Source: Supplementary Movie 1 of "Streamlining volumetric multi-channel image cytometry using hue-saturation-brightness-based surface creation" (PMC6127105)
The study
The authors convert multi-channel fluorescence images into hue, saturation and brightness channels, so that cells carrying several markers can be outlined or tracked together and sorted afterwards by colour. They test this on needlestick injuries of mouse ear skin.

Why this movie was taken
It applies the method to live imaging. The ear of an anaesthetised LysM-GFP x CD11c-YFP mouse, injected intravenously with anti-GR1-PE to label neutrophils, was jabbed once with a 31G needle. Multiphoton stacks (60 µm thick, 4 µm steps) were taken every 30 s for 1 h, starting 30 min after injury; the clock starts at 0:00:00. Left: maximum projection of fluorescence. Right: tracked cells as spheres coloured by median hue (colour bar 0 to 40000), with short lines as tracks. Dermal dendritic cells are generally magenta or red, neutrophils generally green or cyan. The exact display colour of each channel is not stated, and the wound is not marked. Scale bar 50 µm.

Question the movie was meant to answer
How does each cell type move after the injury, and can hue be used to tell their tracks apart?

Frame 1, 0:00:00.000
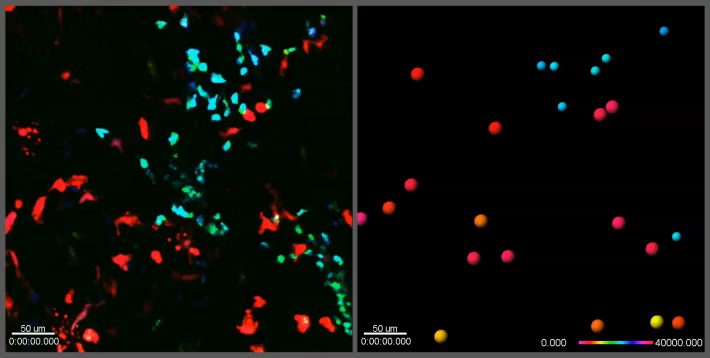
This is living ear dermis about 30 minutes after a needle jab, with two kinds of innate immune cell at work. Dermal dendritic cells, reported by CD11c-YFP, are resident sentinels that sample the tissue for antigen. Neutrophils carry LysM-GFP and anti-GR1-PE; they normally circulate, and in other injury models they leave vessels and crawl toward damage signals such as ATP, formyl peptides and LTB4, which swarming neutrophils amplify. LysM-GFP and GR1 can also mark monocytes, so "neutrophil" here means the dominant population.

Recruitment is already under way: many small, compact neutrophils form a loose cluster, with others scattered through the dermis and a dense file at one edge of the field. That file could be cells in or along a vessel, but no vessel is labelled. Neutrophils differ in hue, probably through their balance of GFP and antibody. The dendritic cells are larger, irregular and sometimes branched, and are spread widely; small CD11c-bright fragments may be debris or cell processes. Mixed signal on a few dendritic cells could mean contact, uptake or merely overlap in the projection.

Tracked spheres mark only some cells and have no trails yet, so migration, and whether hue separates it by cell type, remains to be seen.

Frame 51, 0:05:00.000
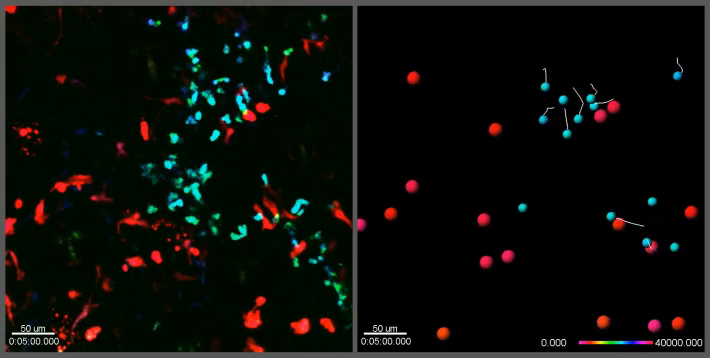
Neutrophils are actively crawling while the dendritic cells mostly hold position. Most tracked neutrophils in the upper group move toward the mid-field cluster, and one from the opposite flank travels inward by roughly 80 µm in five minutes (about 15 µm/min, a typical speed for neutrophils in tissue). Several are elongated, and one trails a thin strand, as expected of a polarised cell pushing its front forward while its rear retracts. Cells entering from two sides suggest a shared attractant source near the cluster, which now looks fuller, but the wound is unmarked. The dense file at the edge has thinned, so it may be feeding this inflow.

Dendritic cell bodies barely shift, although branched ones reshape their processes. Neutrophils keep meeting them, and mixed signal persists on one rounded cell, favouring lasting contact over chance overlap; uptake is not shown.

Hue already separates motile from sedentary cells, but a stationary dendritic cell's brief hue jump is probably a measurement artefact.

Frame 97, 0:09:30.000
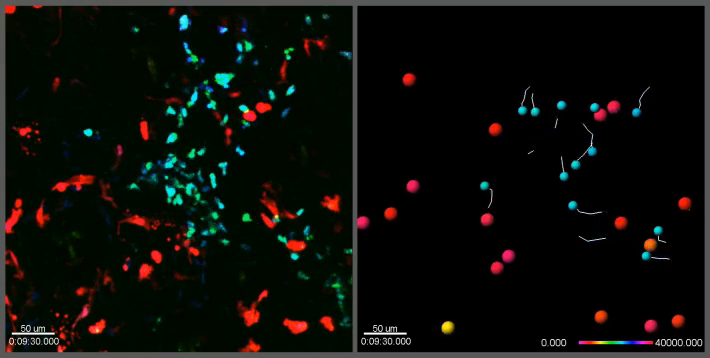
Neutrophils keep converging on the mid-field cluster, and the inflow now looks sustained. From the flank, one tracked cell travels about 95 µm in 4.5 minutes (roughly 20 µm/min), while one from the upper group advances about half as far. Such steady, inward paths suggest chemotaxis more than random patrol, although one cell skirts the cluster instead of entering. Cluster members are crowded and dimmer, yet keep rearranging. Known swarm relays such as LTB4 could sustain this, but a wound-derived signal alone could too. Missing trail heads probably reflect tracking losses.

Dendritic cell bodies still stay nearly in place. Neutrophils reach the branched dendritic cells, briefly share their signal, then crawl on, which argues against uptake there. One neutrophil remains beside the rounded dendritic cell, so contacts range from passing to lasting.

Several stationary dendritic cells flip hue and mostly revert; hue is circular, so a median of red and magenta pixels can land mid-scale, and overlapping neutrophils may add to this.

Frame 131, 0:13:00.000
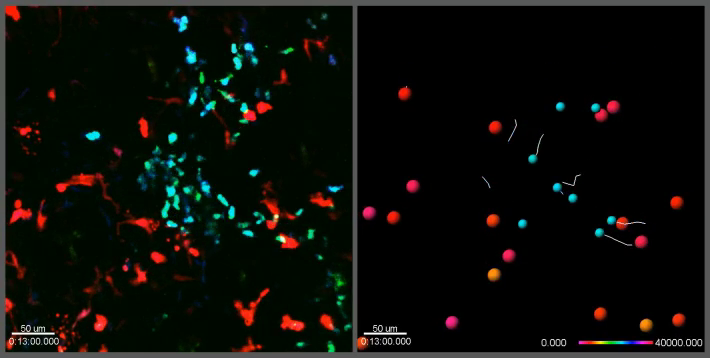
Neutrophils now show two modes: they run fast on the approach and slow down on arrival. Two cells from the flank advance side by side about 55–60 µm in 3.5 minutes (roughly 16–18 µm/min), and one from the upper group covers a similar distance. By contrast, two that had just reached the cluster's near margin barely move for about two minutes, and a third draws in beside them. On the far margin another doubles back on itself. This probably reflects a shallow or saturating attractant gradient, or adhesion to neighbours. The cluster looks looser by the end, although cells may simply be leaving the imaged depth. An isolated neutrophil hardly moves, so the response is not uniform.

One flank neutrophil crosses a branched dendritic cell, whose hue briefly flips to the neutrophil range and then reverts as it passes, showing that overlap can cause these flips. A small mixed spot nearby persists throughout, so my earlier view that contacts there are only brief was too broad; lasting contact or captured material is possible. The rounded dendritic cell keeps its partner.

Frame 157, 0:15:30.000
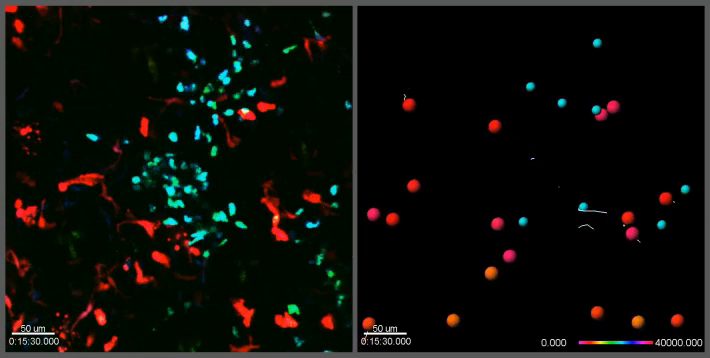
Neutrophils arriving from the flank now stop at the cluster's near margin, which strengthens the fast-approach, slow-arrival pattern. The tracked pair covers roughly 25–40 µm in two minutes, then one stalls and edges back. Elongated neutrophils there become rounder and abut in a clump by 0:15:00, which suggests weakened polarity and transient adhesion.

The last step is not an ordinary half minute. Between 0:15:00 and 0:15:30 cells across the field change about as much as they normally do in two to three minutes, while fixed fragments and autofluorescent structures stay in place, so some recording time is probably missing. The clump's separation, the fuller cluster and the neutrophils now in the gap below the upper group are real positions, but their speed cannot be read. Dendritic cells also appear in a far corner across this step, by entry or by a change in imaged depth.

Neutrophils overlap the lower flank dendritic cell, clear it and overlap it again, probably as successive cells on a shared route. The rounded dendritic cell's partner and the small mixed spot persist.

Two flank dendritic cells creep about 10 µm toward the cluster in the two minutes before the break (roughly 5 µm/min), so "nearly stationary" was too strict; slow crawling or body reshaping could explain this. Another turns neutrophil-like in hue for one time point beside a neutrophil, consistent with signal overlap.

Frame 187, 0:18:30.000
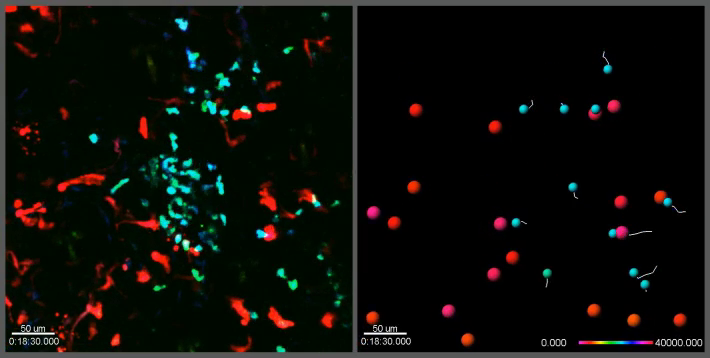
Neutrophils on the flank route crawl across dendritic cells without stopping, so contact does not by itself arrest them. One reaches the lower dendritic cell of the flank pair, overlaps it fully, and emerges on the cluster side half a minute later, still at about 20 µm/min. The dendritic cell's hue shifts only during the overlap, so the neutrophil was not engulfed and probably passed over, under or along it. Another now overlaps the neighbouring dendritic cell.

The flank pair has separated: the lower cell rounds up and shifts about 10 µm toward the cluster, as the strand between them shortens. The persistent mixed spot has faded to a small neutrophil-like remnant in the gap, so my suggestion of captured material looks weaker; a cell or fragment lodged between them fits better.

At the cluster's lower edge, neutrophils newly overlap CD11c-bright fragments, and some mixed signal lasts over a minute; prolonged contact or uptake by neutrophils is possible. Upper-group cells still advance, while near-margin cells move little.

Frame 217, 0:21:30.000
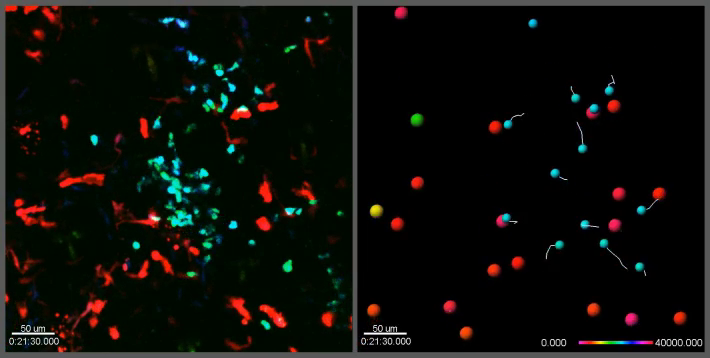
Dendritic cell contact can slow a neutrophil without trapping it. On the flank, one neutrophil lingers over the upper dendritic cell for about 1.5 minutes at roughly 6 µm/min, then leaves toward the cluster at about 18 µm/min. Local adhesion or tissue crowding could explain the pause. Another from the upper group follows a bent dendritic process and clears it at about 17 µm/min.

A neutrophil from below overlaps a CD11c-bright fragment for about a minute, then moves aside while the fragment stays behind. My suggestion of uptake there now looks weaker; transient contact fits better. A new mixed spot appears on the process tip of the dendritic cell beside the cluster as a neutrophil moves onto it, and the rounded dendritic cell keeps its partner.

Inflow continues, and the flank neutrophil that had crossed the lower dendritic cell stalls near the cluster. That dendritic cell creeps another 12 µm or so. Two remote dendritic cells shift hue without overlapping neutrophils, so overlap cannot explain every flip.

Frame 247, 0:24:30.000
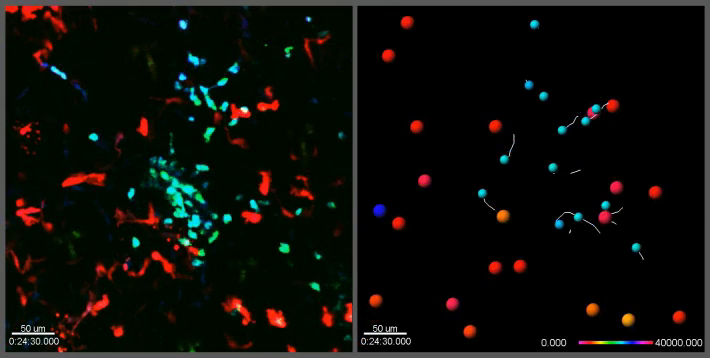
Neutrophils now show both inflow and local exit, so arrival at the cluster is not permanent capture. The neutrophil on the dendritic process tip leaves within half a minute and crawls away from the cluster, about 40 µm in three minutes, so that contact was brief. It may be searching, or have become less responsive to the attractant. From the upper side, another touches a dendritic cell, turns sharply and joins the cluster, slowing as it arrives.

On the flank, one neutrophil approaches at about 20 µm/min, slows near the lower dendritic cell, overlaps it and then separates. That dendritic cell creeps another 15 µm clusterward and elongates, supporting slow crawling. A neutrophil below the cluster overlaps a dendritic cell for about a minute, while the rounded one keeps its partner.

A remote, elongated neutrophil with a long strand appears only at the end; it could be entering the imaged depth or moving along a vessel.

One remote dendritic cell's hue swings widely without a neutrophil nearby, so it is probably measurement instability.

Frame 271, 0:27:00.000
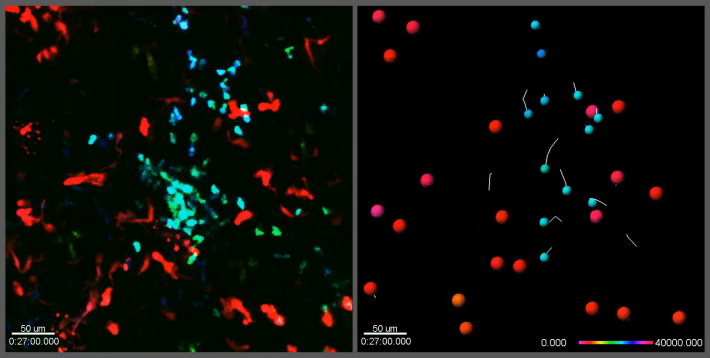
Neutrophils keep feeding the cluster, and at least one apparent departure was only a detour. The cell I described leaving the cluster turns back, follows the near margin for about 25–30 µm and slows at the rim, so local attraction or adhesion still seems to hold it. From the upper group, another travels about 50 µm, near 20 µm/min before slowing, while others string out across the gap, probably along a shared route. The cluster's core also looks more compact.

At the lower edge, mixed signal recurs over CD11c-bright fragments for about two minutes as one tracked neutrophil lingers there. This reopens prolonged contact or uptake, though successive overlapping cells remain possible. Beside the upper group, a dendritic cell keeps its neutrophil partner. The flank dendritic cell elongates and creeps about 10 µm farther clusterward.

The remote streaked neutrophil is probably the compact cell seen 30 seconds later about 60 µm farther along its line (roughly 120 µm/min, far above crawling speed here). That cell backs up about 10 µm over the next 1.5 minutes and is gone by the end, which fits rapid carriage in a vessel followed by brief adhesion, although no vessel is labelled.

Several dendritic cells now occupy the far corner, where only one or two were seen at the start. Isolated dendritic cell hue flips again revert.

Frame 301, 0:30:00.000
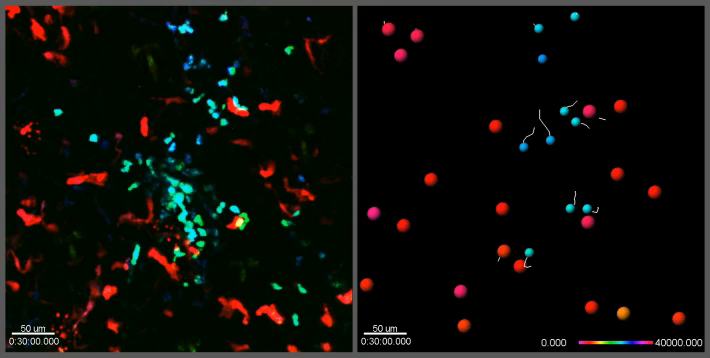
Neutrophils from the flank now gather at the creeping dendritic cell instead of streaming past it. Two arrive one after the other and join a third already alongside; mixed signal on its flank-facing side lasts about two minutes and grows. Contact, local attraction or crowding could hold them, and uptake is not shown. The dendritic cell still creeps about 12 µm clusterward, its first neutrophil moving with it.

At the cluster's lower edge, the tracked neutrophil I saw lingering leaves the CD11c-bright fragments behind, weakening uptake by that cell. It then overlaps a dendritic cell tip for about 1.5 minutes and turns back toward the cluster, so this contact is transient.

Two upper-group neutrophils advance about 40–50 µm (13–16 µm/min). The core, compact at first, stretches toward the lower edge, so it is a shifting crowd rather than a fixed aggregate.

The dendritic cells newly present in the far corner creep about 11–19 µm in three minutes, mostly inward (4–6 µm/min), so slow dendritic cell movement is not confined to the flank. Both contacted dendritic cells keep their hue through bright overlap, while isolated ones turn orange, so hue flips are a poor readout of contact.

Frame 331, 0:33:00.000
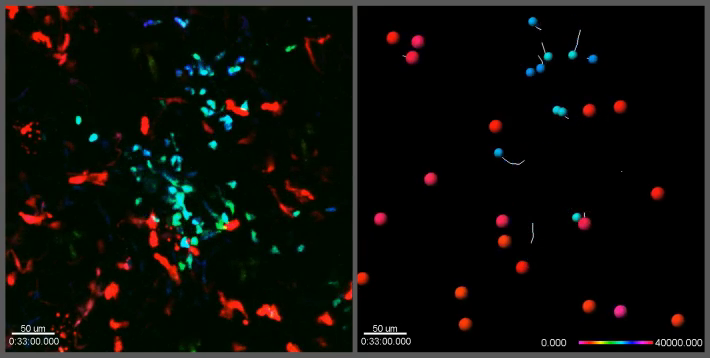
Neutrophils gathered at the flank dendritic cell now pass across it and disperse, so that gathering was a temporary stop on the route. They shift from its flank-facing to its cluster-facing side, form a short bridge to the cluster's lower edge, then separate, leaving only a small mixed spot. This argues against stable uptake. The dendritic cell moves only about 5 µm; crowding or adhesion may hinder its crawling, though pauses could be spontaneous.

Beside the upper group, mixed signal at one end of the dendritic cell clears after about two minutes, while a neutrophil remains at its other end.

The neutrophil that had turned back from the lower edge advances about 35 µm into the cluster (roughly 14 µm/min). Another from the upper group instead curves along the cluster's margin, suggesting a shallow or spread-out attractant source.

Contrary to my last note, the contacted flank dendritic cell can flip hue, once during overlap; an isolated one flips too, so hue still cannot report contact.

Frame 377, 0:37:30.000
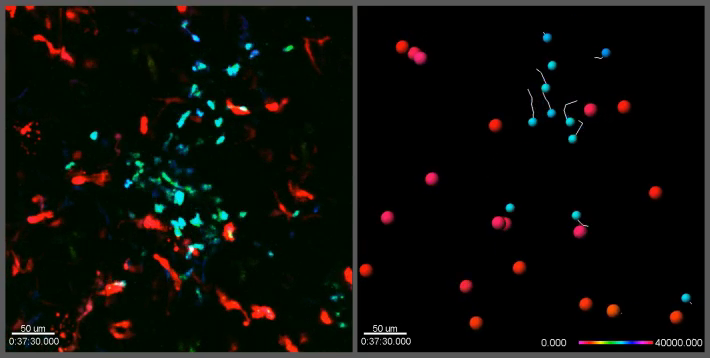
Neutrophils in the upper group now advance together, draining it into the gap above the cluster. Three tracked cells cover about 55–80 µm in 4.5 minutes (12–17 µm/min), which suggests a shared directional cue still operates more than an hour after injury. One outer cell instead drifts away. The cluster core spreads out, so inflow does not make it steadily denser.

At the flank dendritic cell, one tracked neutrophil loops out and back and remains alongside, so my "temporary stop" does not apply to every visitor. Strong mixed signal covers this dendritic cell at 36 minutes, then shrinks to a spot within its outline; overlap or adhesion is likely, and uptake remains unproven. Mixed signal at the lower-edge fragments persists for about four minutes, supporting a recurrent or lasting contact site.

Two dendritic cells on the cluster's opposite side meet or overlap as the lower one shifts about 20 µm, so dendritic cell bodies can reposition. Isolated hue flips recur without neutrophils nearby.

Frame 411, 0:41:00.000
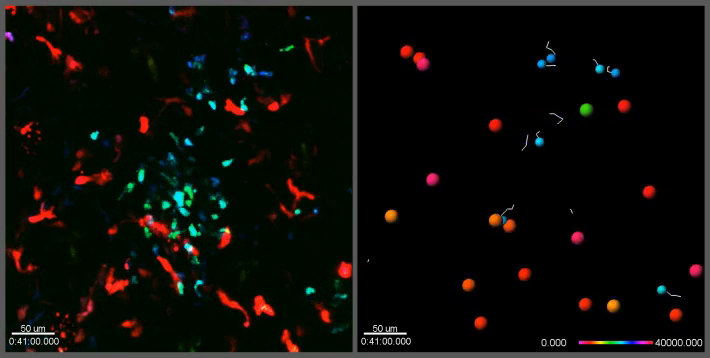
The coordinated upper-group advance breaks up. After about two minutes at up to roughly 16 µm/min, tracked leaders slow, turn sideways or cross paths in the gap, while cells behind them barely progress. A weaker or locally conflicting cue, or crowding, could explain this. The core tightens as its outer cells thin, and one bright neutrophil body holds position there throughout, consistent with arrest.

Below the cluster, a neutrophil leaves a dendritic cell and crawls clusterward about 40 µm in 2.5 minutes (16 µm/min), so the centre still attracts some cells. A slower flank neutrophil also moves inward.

The flank dendritic cell's mixed signal retreats to one end and shrinks, favouring departing or overlapping neutrophils over uptake. Neutrophils successively overlap one end of the dendritic cell at the cluster's margin; a tracked one joins last. Its hue flips during that overlap, but the dendritic cell below flips only after its visitor leaves. Contact at the lower-edge fragments continues.

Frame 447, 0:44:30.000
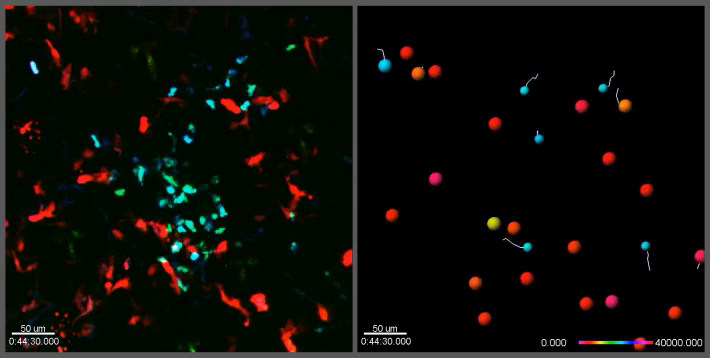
The cluster is reorganising, as neutrophils shift from its core toward the lower edge. The bright core body stretches into a file by about 43 minutes, then separates into distinct cells, so my "arrested" neutrophil was either only paused or several abutting cells. Local attraction near the CD11c-bright fragments could draw them, but the cue is unseen. The tracked neutrophil at the margin dendritic cell leaves it and crawls about 40 µm to that edge, so this contact was transient.

Upper-group cells that had turned sideways resume inward crawling at about 12–13 µm/min, so the stall was temporary. One reaches a dendritic cell, whose hue turns orange; a gap neutrophil makes little net progress. A flank neutrophil bends from inward to sideways movement, about 55 µm overall, so attraction is not uniform.

The creeping dendritic cell's mixed tip clears as it shifts about 10 µm, further weakening uptake.

A mixed-signal cell enters at the far corner and moves about 45 µm inward, near 15 µm/min, while its hue shifts from violet to cyan. Its speed suggests a neutrophil or monocyte, yet its track carries the larger sphere otherwise used mainly for dendritic cells, so neither its hue at one moment nor its tracked size is a safe identity.

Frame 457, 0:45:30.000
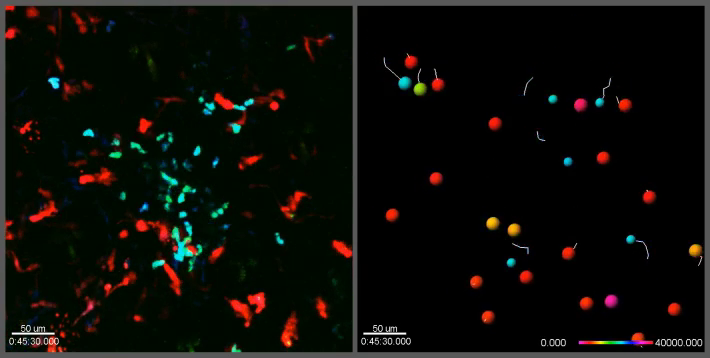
Neutrophils gather more tightly at the lower-edge CD11c-bright fragments. Over the first half minute, nearby cells rearrange in small steps. At the next time point, several abut in a compact clump there, while the core is reduced to a loose file leading toward it. This supports the redistribution I described earlier, and local attraction or adhesion could hold the cells there.

How fast this happened cannot be read. Across the last step, as across the one after 0:15:00, cells throughout the field change about as much as they usually do in three minutes: several distant dendritic cells shift about 10–18 µm or change outline, and several neutrophil tracks break. Fixed fragments and autofluorescent structures stay within a micrometre or two, which argues against tissue deformation and favours missing recording time, perhaps with refocusing. The flank neutrophil's inward step of about 14 µm needs the same caution.

A neutrophil again abuts the elongated dendritic cell's tip below the cluster, perhaps a repeated contact. One remote dendritic cell turns from orange through magenta to green as a neutrophil draws beside it; overlap may contribute, but the hue already changed beforehand.

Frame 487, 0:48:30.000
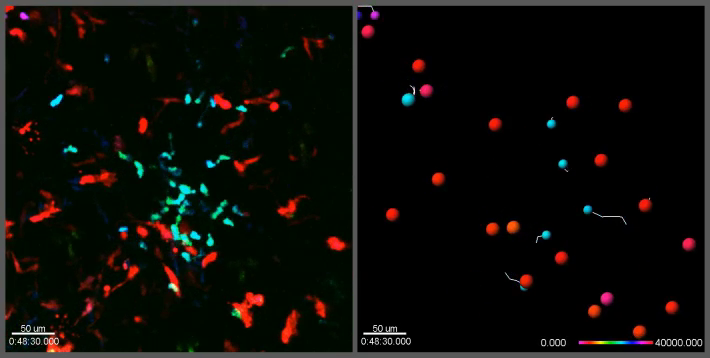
The lower-edge neutrophil gathering is temporary. It stays compact for about a minute, with mixed signal brightening over the CD11c-bright fragments, then opens out while the core refills. By the end a loose band of neutrophils links the two sites and little mixed signal remains, so recurrent contact fits better than uptake. The lasting redistribution I favoured earlier now looks wrong; local cues or adhesion probably keep shifting.

Inflow continues unevenly. The flank neutrophil turns inward and speeds up from about 17 to 35 µm/min, while an upper-group cell slows from roughly 20 to 5 µm/min. On the opposite margin, neutrophils gather beside a faint dendritic cell for about a minute, then string out inward. Another curls away from the lower edge and overlaps the elongated dendritic cell's tip, whose hue stays unchanged.

The dendritic cell beside the fragments creeps about 10 µm. A motile violet cell enters at a far corner, probably a leukocyte with mixed signal, so hue alone remains ambiguous.

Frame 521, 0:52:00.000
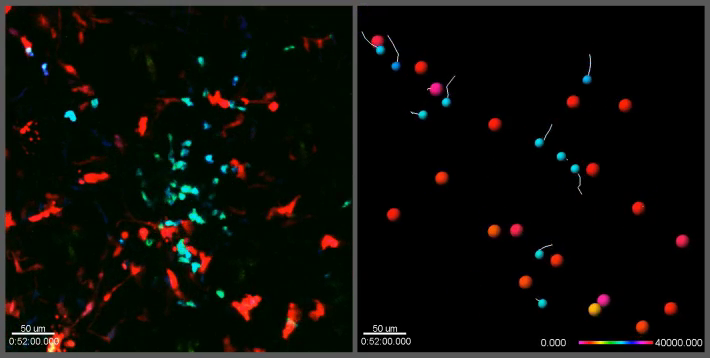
Neutrophil recruitment is spreading inward from the far corner as the cluster keeps redistributing. Two motile cells from that corner advance about 50–65 µm (14–19 µm/min), while their hue drifts from violet toward blue or cyan. The earlier mixed-signal cell from the same corner made the same shift, so the drift probably follows position, depth or signal spillover there more than cell identity; that earlier cell's tracking sphere now also changes from dendritic cell size to neutrophil size. Their speed and shared inward direction suggest neutrophils or monocytes on a common route, and one overlaps a dendritic cell on the way. A dendritic cell at that corner creeps about 15 µm the same way. A newly tracked upper-group cell also moves inward at about 15 µm/min.

The flank neutrophil instead bends past the core toward the gap, so the attractant is probably patchy or spread out.

At the lower edge, mixed signal over the CD11c-bright fragments stays bright for about 1.5 minutes, then fades as neutrophils pack into a clump beside them. This again favours recurrent contact over uptake. The neutrophil on the elongated dendritic cell's tip leaves and drifts about 30 µm outward, while that dendritic cell keeps its hue.

The upper flank dendritic cell creeps about 13 µm clusterward. Brief yellow flips in other dendritic cells remain ambiguous.

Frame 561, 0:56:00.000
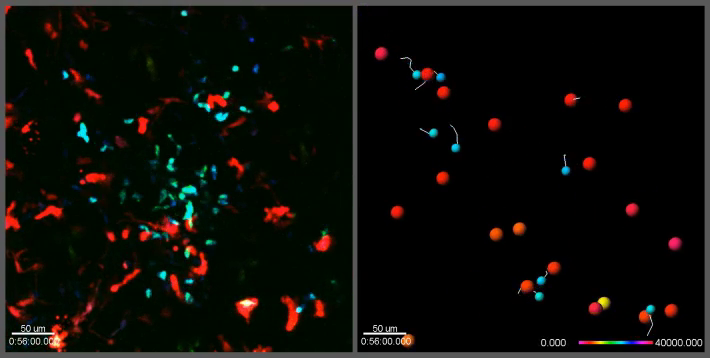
Neutrophils keep redistributing around dendritic cells while recruitment continues. The lower-edge clump loosens within about two minutes as cells spread toward the elongated dendritic cell, and mixed signal runs along it for about a minute, then clears. Correcting my last note, the neutrophil drifting outward there loops around that cell and crosses back. By the end, core neutrophils stretch again toward the CD11c-bright fragments, consistent with recurrent rather than permanent contact.

Both far-corner cells advance about 50 µm (roughly 13 µm/min), and one crosses a dendritic cell and emerges beyond it, so the route persists. Another neutrophil enters from the opposite lower border, crawls about 45 µm inward and slows against a dendritic cell. Near the cluster, a tracked neutrophil stalls for about three minutes, then moves almost 20 µm in one.

Neutrophils also gather around the upper dendritic cell, probably through local adhesion or attraction. A large remote dendritic cell acquires bright mixed signal after a neutrophil reaches it; contact, overlap or uptake remains possible.

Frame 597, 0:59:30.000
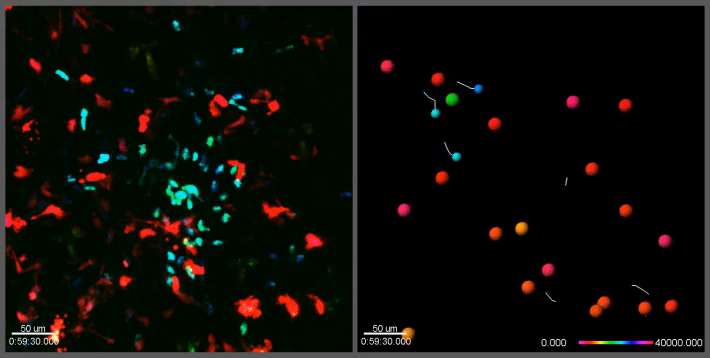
Neutrophils pull back from the CD11c-bright fragments and re-form a compact core, so the stretch I described last time again reversed. Mixed signal at the fragments shifts from spot to spot as neutrophils move, then shrinks to a small patch, favouring recurrent contact over stable uptake.

The large remote dendritic cell loses its mixed signal within about a minute as a neutrophil becomes visible at its edge. Uptake there now looks unlikely; its hue flip also reverts, consistent with overlap. The neutrophil I described slowing against another dendritic cell leaves it, crawling about 35 µm in three minutes.

Inflow persists some 90 minutes after injury: both far-corner cells advance about 50 µm (13–15 µm/min), and a large polarised neutrophil crawls from the upper dendritic cell toward the core, trailing a strand. It is a thinner stream, however, because neutrophils in the upper group and flank have fallen by more than half since the start. Near the cluster, another manages only about 6 µm/min, while neutrophils newly overlap both ends of a nearby dendritic cell.

Dendritic cells at the far corner and on the flank still creep, about 11–17 µm and mostly inward, so they too are closing slowly on the cluster. Hue broadly separates the cell types, but one dendritic cell flips green repeatedly, so motion remains a necessary check.

